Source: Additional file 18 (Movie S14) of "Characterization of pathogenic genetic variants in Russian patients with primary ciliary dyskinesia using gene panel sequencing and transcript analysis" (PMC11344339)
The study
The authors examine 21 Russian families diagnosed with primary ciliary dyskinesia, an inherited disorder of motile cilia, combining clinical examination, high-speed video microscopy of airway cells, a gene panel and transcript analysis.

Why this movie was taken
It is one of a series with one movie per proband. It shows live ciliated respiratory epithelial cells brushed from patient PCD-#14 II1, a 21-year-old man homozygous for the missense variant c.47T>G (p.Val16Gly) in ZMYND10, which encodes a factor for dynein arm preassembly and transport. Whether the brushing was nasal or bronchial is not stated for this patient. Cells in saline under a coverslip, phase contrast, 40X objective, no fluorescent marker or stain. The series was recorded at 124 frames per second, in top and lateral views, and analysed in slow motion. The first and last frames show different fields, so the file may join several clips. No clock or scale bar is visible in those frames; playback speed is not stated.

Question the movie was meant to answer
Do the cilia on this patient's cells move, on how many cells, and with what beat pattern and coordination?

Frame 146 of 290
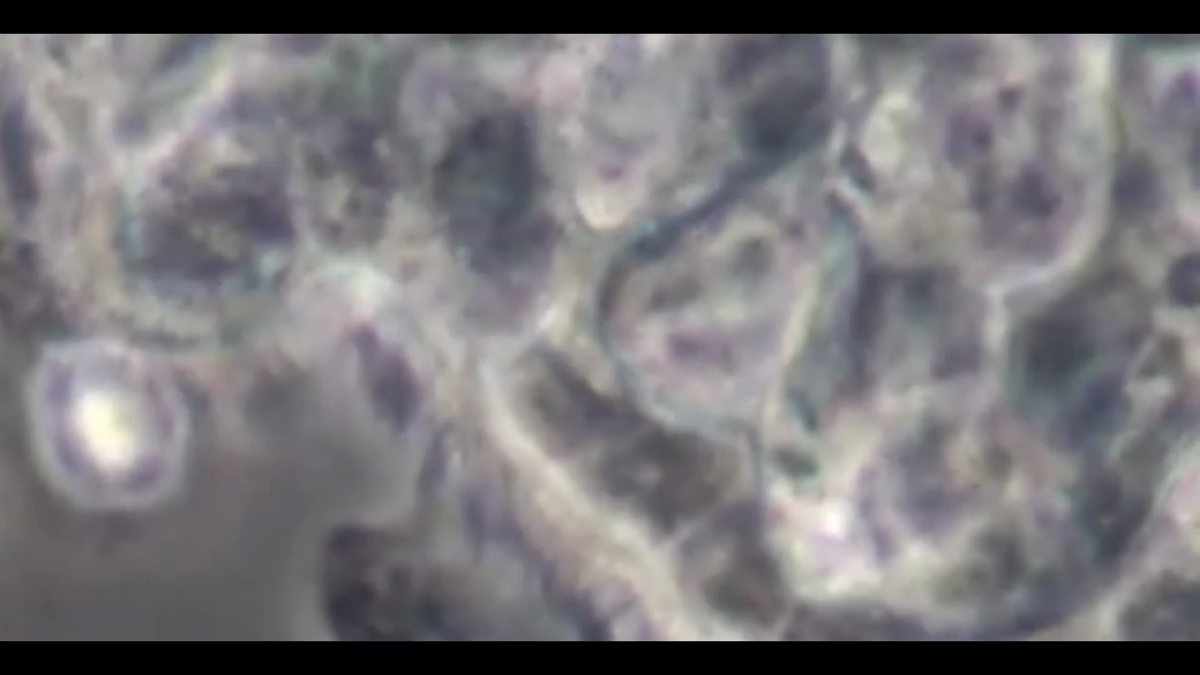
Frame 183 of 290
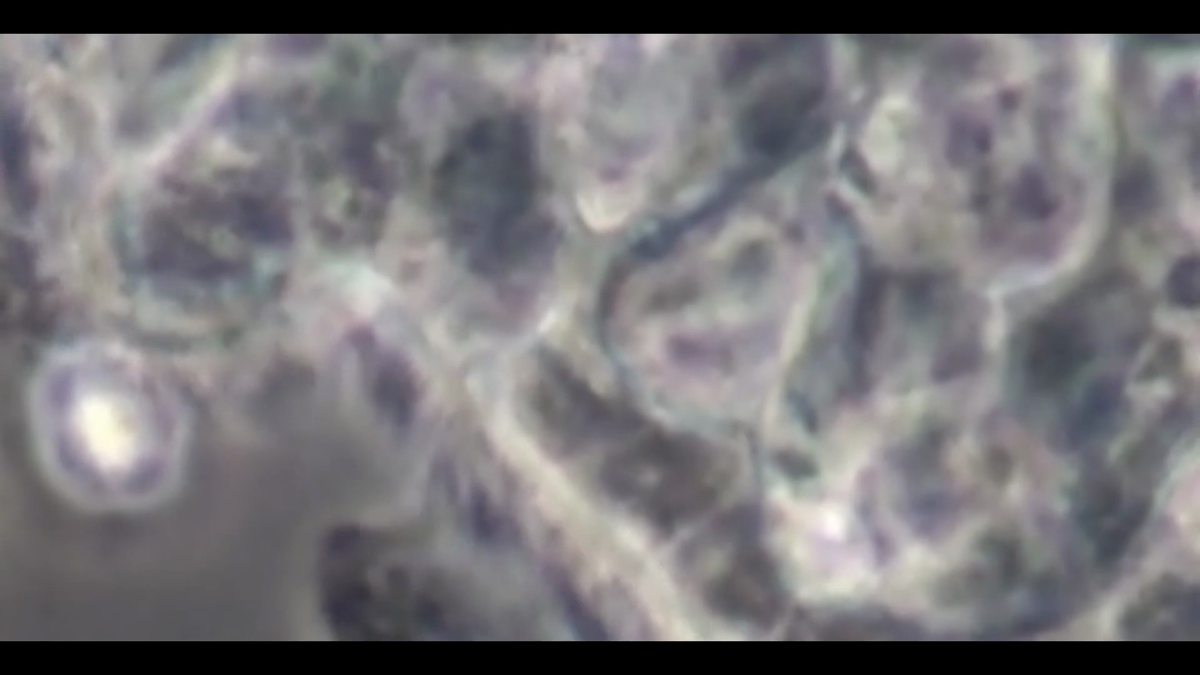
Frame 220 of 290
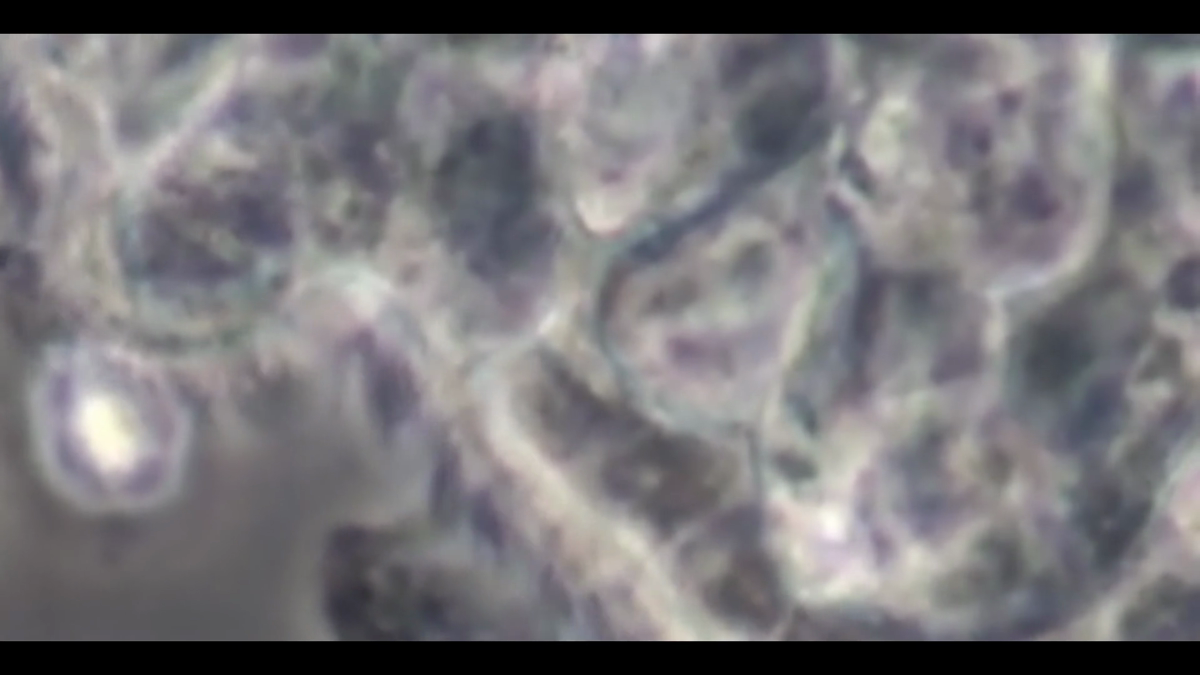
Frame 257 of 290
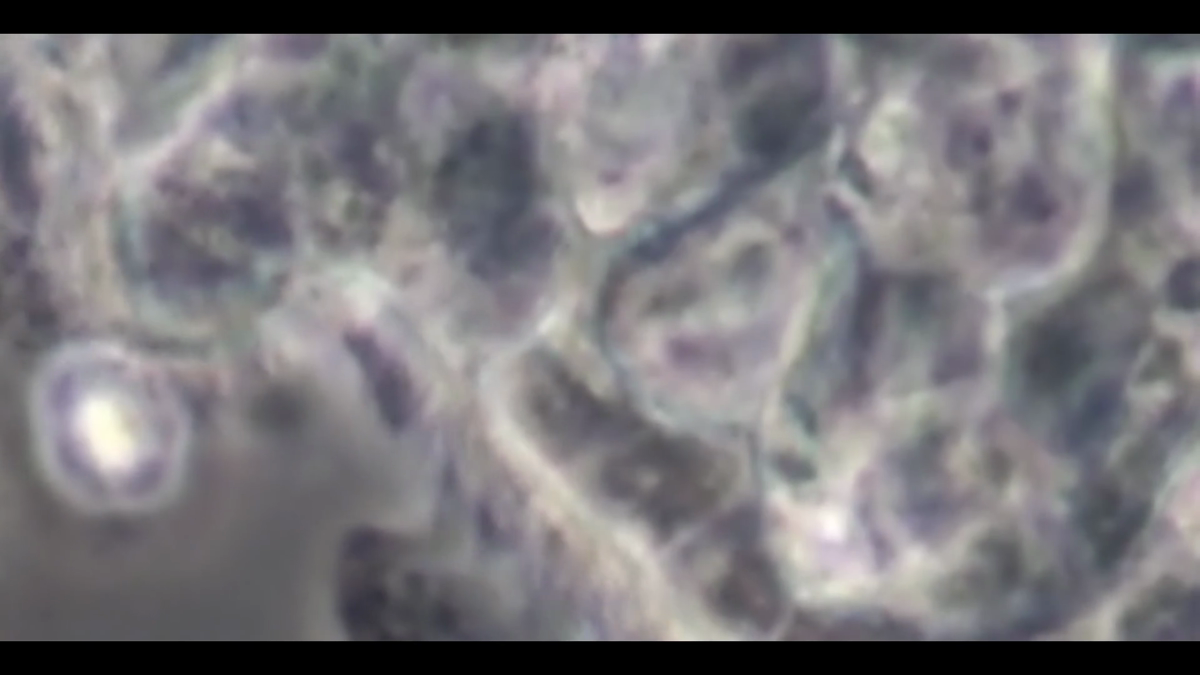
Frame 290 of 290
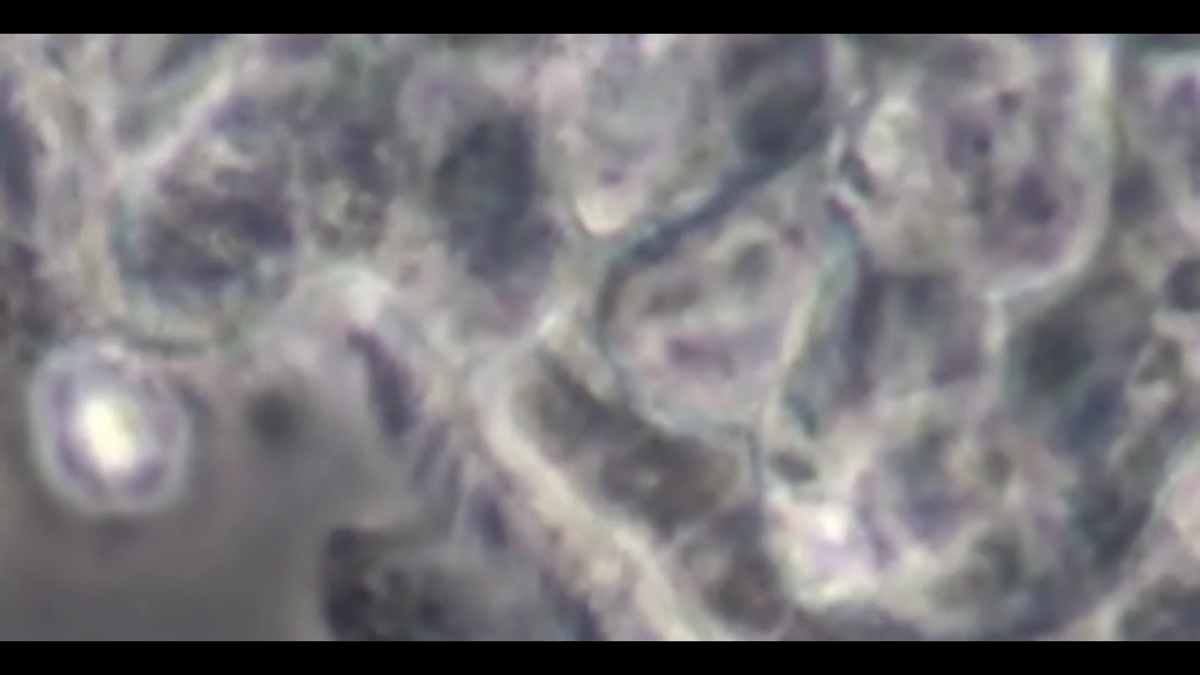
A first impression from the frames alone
Neighbouring cilia on one edge run at widely different tempos in the same clip. Frames and notes: gap shafts repeat about every 12 frames, a strand at the top of the upper tuft takes about 20 frames for one sweep and returns only after roughly 40 or more, and the lower border is also slower. All share one clip, so playback speed cannot explain it. Inference: cells, or even axonemes, may differ in how much dynein they assembled, a graded mosaic that a marginal assembly factor could produce. Brushing damage, local crowding, or mechanical load could do the same.

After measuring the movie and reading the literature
Neighbouring airway cilia keep different beat tempos
In one of two clips from a patient with a faulty dynein-assembly gene, three patches of cilia along one edge repeat at clearly different tempos, the slowest about 3.6 times slower than the fastest, but only three slow cycles were filmed and the cause is untested.

Three patches of cilia on one edge keep different tempos, but in only one of this patient's two clips. In the second clip, shafts in the cleft repeat every 12.5 frames (11 intervals, SD 0.8), the lowest border every 20.2 (5 intervals, SD 1.2), and the tuft above the cleft about every 45 (three cycles). They share the same frames, so playback speed cannot explain it. Static tissue has no such peaks and an immotile CFAP300 patient gives none in two clips.

What is missing matters. There is no cell-boundary marker, no healthy control, no dynein stain matched to live cells and no longer recording, so neither 'different cells' nor any cause is tested.

The slow element looks like several cilia lifting together and snapping back near frames 195, 240 and 285, rather than one strand. These times were read by eye: automatic timing failed, the slow zone was inconsistent between half-clips, and the second return falls among small camera jumps. Weak peaks at 20.5, 14.6 and 11.1 frames are probably harmonics, but some pull from neighbours is possible. The middle border is fast, about 13 frames, contrary to part of the reader's note. In the first clip the areas run at 28-37 frames, too close to separate in 145 frames.

I infer, at about 60%, groups of cilia or cells with their own rates in disrupted tissue. Load in the cleft could contribute. A mucus thread is unlikely.

Elsewhere, a spread appears in 4 of 9 clips from five other patients: both CCDC103 clips, one of two HYDIN clips and the PCD-#20 clip, but neither DNAH11 nor CFAP300. This shows the pattern is not confined to ZMYND10. It does not exclude a dynein cause: CCDC103 anchors dynein arms, PCD-#20 is unsolved, and the HYDIN spread is smaller and partly irregular. Fig. 1G shows DNAH5 in the cilia of a single PCD-#14 cell, compatible with a leaky allele but silent on variation between cells.

The paper reports fewer motile cells and asynchronous beating with impaired mechanics. I found no tempos in it; its beat-pattern table, Additional file 3, was unavailable, and likely original ZMYND10 reports were closed. The nearest opened study finds different frequencies within each brushed sample of healthy children, though between edges. What is left as new is a 3.6-fold measured spread along one edge in one clip of one patient: a modest addition to a reported asynchrony. Healthy brushings mapped the same way would be the first test.

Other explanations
1) Graded dynein assembly caused by Val16Gly (about 12%). For: paper reports abnormal DNAH5 distribution, and Fig. 1G shows DNAH5 remaining in the cilia of the one cell displayed. Against: n = 1 stained cell, no cell-to-cell measure; a smaller, partly irregular spread in 1 of 2 HYDIN clips, where DNAH5 looked normal. That is the only motile non-dynein control and is weak; CCDC103 is itself a dynein-arm anchoring factor and PCD-#20 is unsolved, so neither excludes a dynein cause. 2) Load or crowding slows the tuft (about 20%, may combine). For: gap shafts reach its tip, and weak extra peaks exist. Against: it swings into open fluid and does not follow the 12-frame rhythm. 3) Passive mucus thread (about 5%). Against: several basally rooted cilia move together, slow lift and quick return. 4) Splice, playback or camera artefact (under 3%) for the whole pattern; one slow return does coincide with camera jumps. 5) Variation between axonemes of one cell: cannot be separated from variation between cells without boundaries. The dark blob (41 frames) and the lower cell's edge (13.8 frames) may be moved or shadowed by cilia and are not counted.

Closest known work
Nearest opened: PMC7545929 (passages): 135 healthy children, nasal brushing at 37 C. It states that cilia beat at different frequencies within each sample; across subjects the lowest edge mean ranged 2.3-10.4 Hz and the highest 7.3-24.3 Hz; about 20% of edges had dyskinetic areas. Same: frequency spread inside one brushed sample. Differs: healthy, between edges, subject-wide extremes rather than a ratio in one person. Left as new: a measured 3.6-fold spread along one edge, in one clip of one ZMYND10 Val16Gly patient. PMC11344339 (opened): asynchrony reported, no tempos found. PMC6044906 (passages): Zmynd10 mutant mouse sperm mostly immotile, rarely aberrant; no airway tempo in passages read. PMC4732763 (passages): truncating ZMYND10, both dynein arms absent. PMC3738835 and PMC3738827: tried by remembered id as likely original ZMYND10 reports, not open, so prior Val16Gly motility data are unchecked. Listing only: PMC13194126 (near-complete immotility), PMC4518667 (CCDC103), PMC9940908 (zebrafish local synchronization).

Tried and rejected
First frequency map failed numerically, rerun. First cross-movie run ran out of memory, rerun on reduced frames. Whole-frame period percentiles are contaminated by drift (64-frame values in DNAH11, HYDIN clip 2, PCD-#20), so hand-placed regions were used; they were chosen after seeing the maps, so patients must not be ranked. Registration shifts flipped by about 2 pixels, so kymographs and interval counts used unregistered frames. Automatic timing of the slow tuft failed. Whole-number locking rejected (ratios 3.6 and 2.2). Withdrawn from my first draft: that the zones are equally consistent in both halves, that clip 1 adds distinct tempos, and that other patients' movies strongly argue against a dynein cause.

